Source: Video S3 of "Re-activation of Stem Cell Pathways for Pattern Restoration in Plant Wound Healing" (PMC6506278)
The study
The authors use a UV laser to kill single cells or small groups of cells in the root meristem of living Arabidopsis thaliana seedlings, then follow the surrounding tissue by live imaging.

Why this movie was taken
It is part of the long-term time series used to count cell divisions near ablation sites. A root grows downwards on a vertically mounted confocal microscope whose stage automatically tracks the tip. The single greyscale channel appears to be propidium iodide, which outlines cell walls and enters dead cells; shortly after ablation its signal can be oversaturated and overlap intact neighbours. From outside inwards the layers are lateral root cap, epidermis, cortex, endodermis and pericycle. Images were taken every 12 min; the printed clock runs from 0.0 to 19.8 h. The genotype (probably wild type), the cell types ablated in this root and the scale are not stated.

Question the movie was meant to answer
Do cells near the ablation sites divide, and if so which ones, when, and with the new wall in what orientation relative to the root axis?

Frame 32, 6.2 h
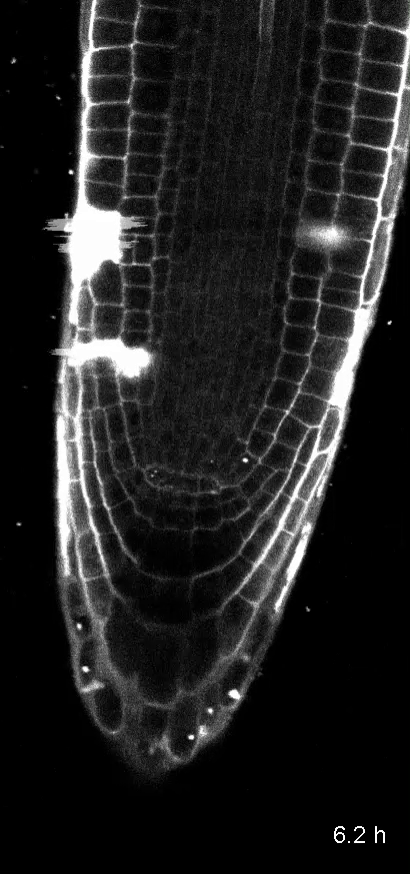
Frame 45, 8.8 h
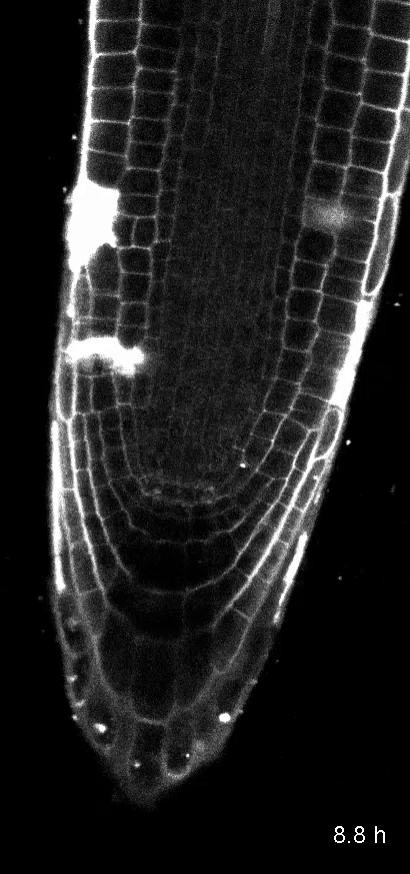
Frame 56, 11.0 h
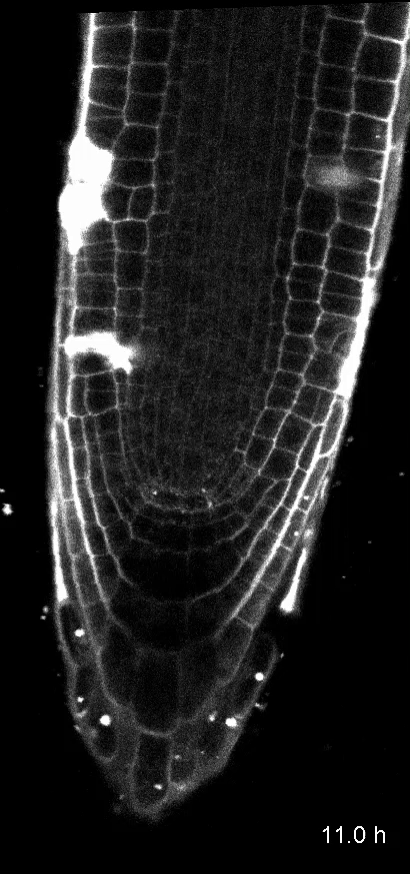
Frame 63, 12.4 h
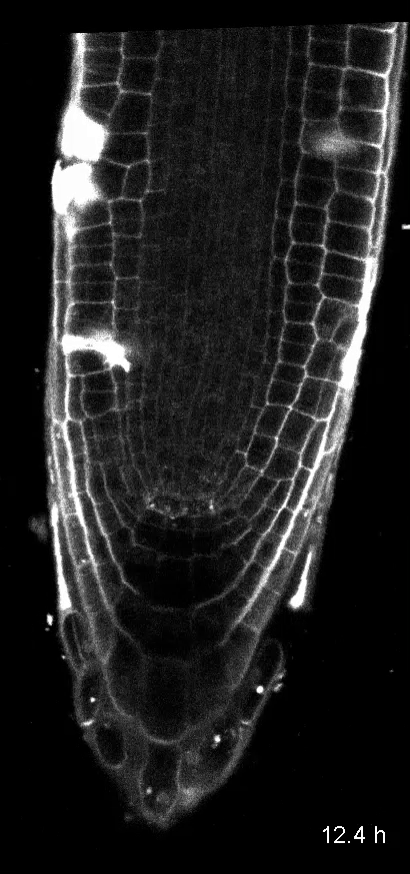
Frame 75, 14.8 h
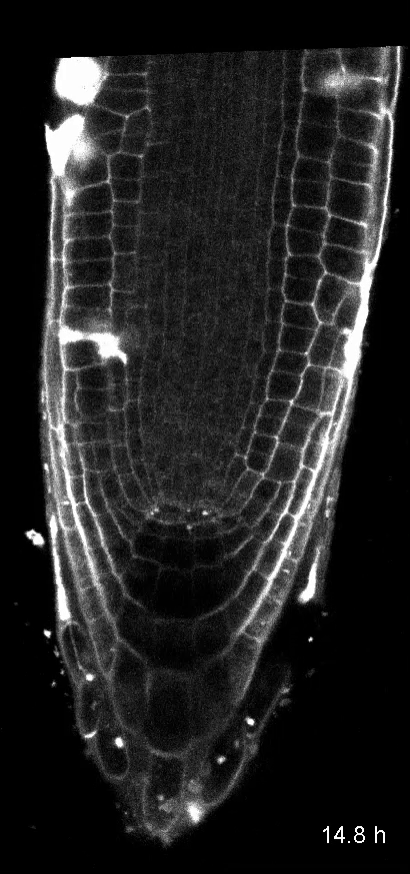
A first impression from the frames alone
The replacement lineage divides again about 10 h after its reoriented division, possibly with both sisters nearly in step. Seen: the axis-parallel wall is first visible at about 4.0 h, a transverse wall crosses the outer daughter at about 14.0-14.2 h, and a fainter, uncertain wall may cross the inner sister from about 14.4 h. The interval of about 10 h is short compared with many reported cycle lengths for this meristem. The sisters also grew very differently, since the outer one widened strongly while the inner one barely changed. Inference: wounding may shorten the next cycle, and a timer inherited at division could matter more than cell size or new position. Cortical cells on either side also divided by about 13.6 h, so ordinary local cycling is a serious alternative.

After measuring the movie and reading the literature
Both wound-replacement sister cells divide again after ten hours
In one wounded root, the one cortical replacement pair that could be followed divided again (2 of 2 daughters) about ten hours after it formed, the two within about half an hour of each other; this is at the fast end of normal, and a single pair cannot show that the wound caused it.

The test that would show a wound effect, many wounded pairs against unwounded sisters matched for position, cannot be run on this material. What follows is one pair in one root.

When a root cell is killed, the living cell on its inner side divides parallel to the root axis and its outer daughter fills the gap. What do those daughters do next? In a cortical cell beside the upper corpse, the axis-parallel wall appears at about 4.0 h; the part of the cell clear of glare has no wall at 3.0-3.6 h. The outer daughter gains a transverse wall at about 13.8-14.2 h. The inner daughter's wall, which the first reader doubted, is faint and overlaps noise in single frames, but persists at one height from 14.2-14.4 h and peaks in the averaged profile after, not before. So 2 of 2 daughters redivide after about 10 h, at most about 0.6 h apart. The outer sister widened about twofold, partly as glare retreated; the inner kept its width; both lengthened.

Is 10 h fast? One earlier division in the same file left two daughters undivided for at least 12.2 and 11.4 h, so the pair is quicker than both. Against a special effect, cortical cells directly above and below divided at about 12.0-13.4 h on the clock, just before the pair, and the opposite cortex at about 9.4-12 h. A published median in light is 12.6 h across tissues, with single intervals of 10 h even in the dark, although the dark cortex median is 23 h. Ten hours is the fast end of ordinary; wound acceleration is possible but not shown.

'Timer rather than size' is not supported: the narrow sister caught up, so a size rule or a shared neighbourhood explains joint division equally well. A model of pure timers makes sizes diverge.

Repeats are lacking. No other movie can test it (0 of 3). At a second wound here, 0 of 2 daughters divided within 8-9 h before being lost, and another cell's apparent 3.4-4 h interval is probably a depth effect.

The source paper's plots time only the first restorative division and show repeated periclinal divisions after larger wounds. I found no second-cycle interval in the parts examined; several figures on other topics were not opened. Shortened cycles near root ablation are known. What is left as new is one timed second cycle: a small, sound observation worth measuring across the authors' roughly 40 ablation sites.

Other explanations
(1) Wounding shortens the next cycle too. FOR: 10 h versus >=11.4 and >=12.2 h; truncated G1 in cells regenerating after root ablation. AGAINST: 1 pair; 2 comparators from 1 mother, further from the tip; neighbours divided at nearly the same clock time; no second site confirms it (the upper right-hand pair had 0 of 2 daughters divided by 8-9 h, when it was lost). About 30%. 
(2) Inherited timer rather than size. FOR: sisters of very different birth width divide together. AGAINST: they were of similar section when they divided (29 vs 23 px wide), so a size rule, shared position or shared wound signal fits equally. Section is not volume. About 10%, not separable. 
(3) Inner wall from another focal depth. FOR: faint, single plane, single-frame contrast overlaps noise; plane shifts elsewhere from about frame 82. AGAINST: persists at one fractional height in consecutive frames. About 10%; would leave 1 of 2 daughters. 
(4) First wall older than 4 h, hidden by glare. AGAINST: exposed lower part wall-free at frames 16-19. About 5%; would lengthen the interval. 
(5) Frame jump at 66-67 creating walls. Walls appear later and persist. Under 3%.

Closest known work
Nearest: PMC10760015 (opened by passage): cells near a root ablation truncate G1 (as little as 2 h) and divide rapidly; cites 3-7 h rates in regeneration and root formation. Same: faster cycles after injury. Different: root-tip regeneration, not daughters of a single-cell replacement division. Left as new: the roughly 10 h second interval and small sister lag in one such pair. 
PMC6506278 (source; opened by passage and figure): accelerated first restorative division only. 
PMC6446972 (opened by passage): unwounded intervals; dark cortex median 23.0 h, transit-amplifying median 21.5 h with minimum 10 h, light median 12.57 h. 
PMC6900583 (opened by passage): same group's review; one division shortened from 18 to 5-12 h after ablation; first division. 
PMC10653611 (opened by passage): size-control model; timer cells divide together but sizes diverge. 
PMC11706681 (search hit only, not opened): division dynamics in regenerating roots.

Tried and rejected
Looked for repeats at the lower-right root-cap wound in the same movie. An upper epidermal cell gains an arched wall at about frames 38-44; 0 of 2 daughters are seen to divide by about frame 84 (8-9 h), then the plane changes: no support, but not a clear failure. A lower cell shows an axis-parallel wall from about frames 58-60 and its inner part a transverse wall at about 77-78, an apparent interval of 3.4-4 h; the axis-parallel wall vanishes when the plane shifts (84-88), so it may be partial in depth and is not counted. It warns that single-plane appearance times can mislead, including for the pair reported here. Left-epidermis kymographs suggested short intervals, but slanted walls double the lines, so they were not used. The contrast trace for the frame-5 comparator wall detects that wall (about 5 at frame 4, 14-26 by frames 5-13) but the hand-drawn path slips off after frame 45; the image montage was used instead. The single-frame search for the inner wall has false peaks (61, 67), so only persistence and averages are trusted.

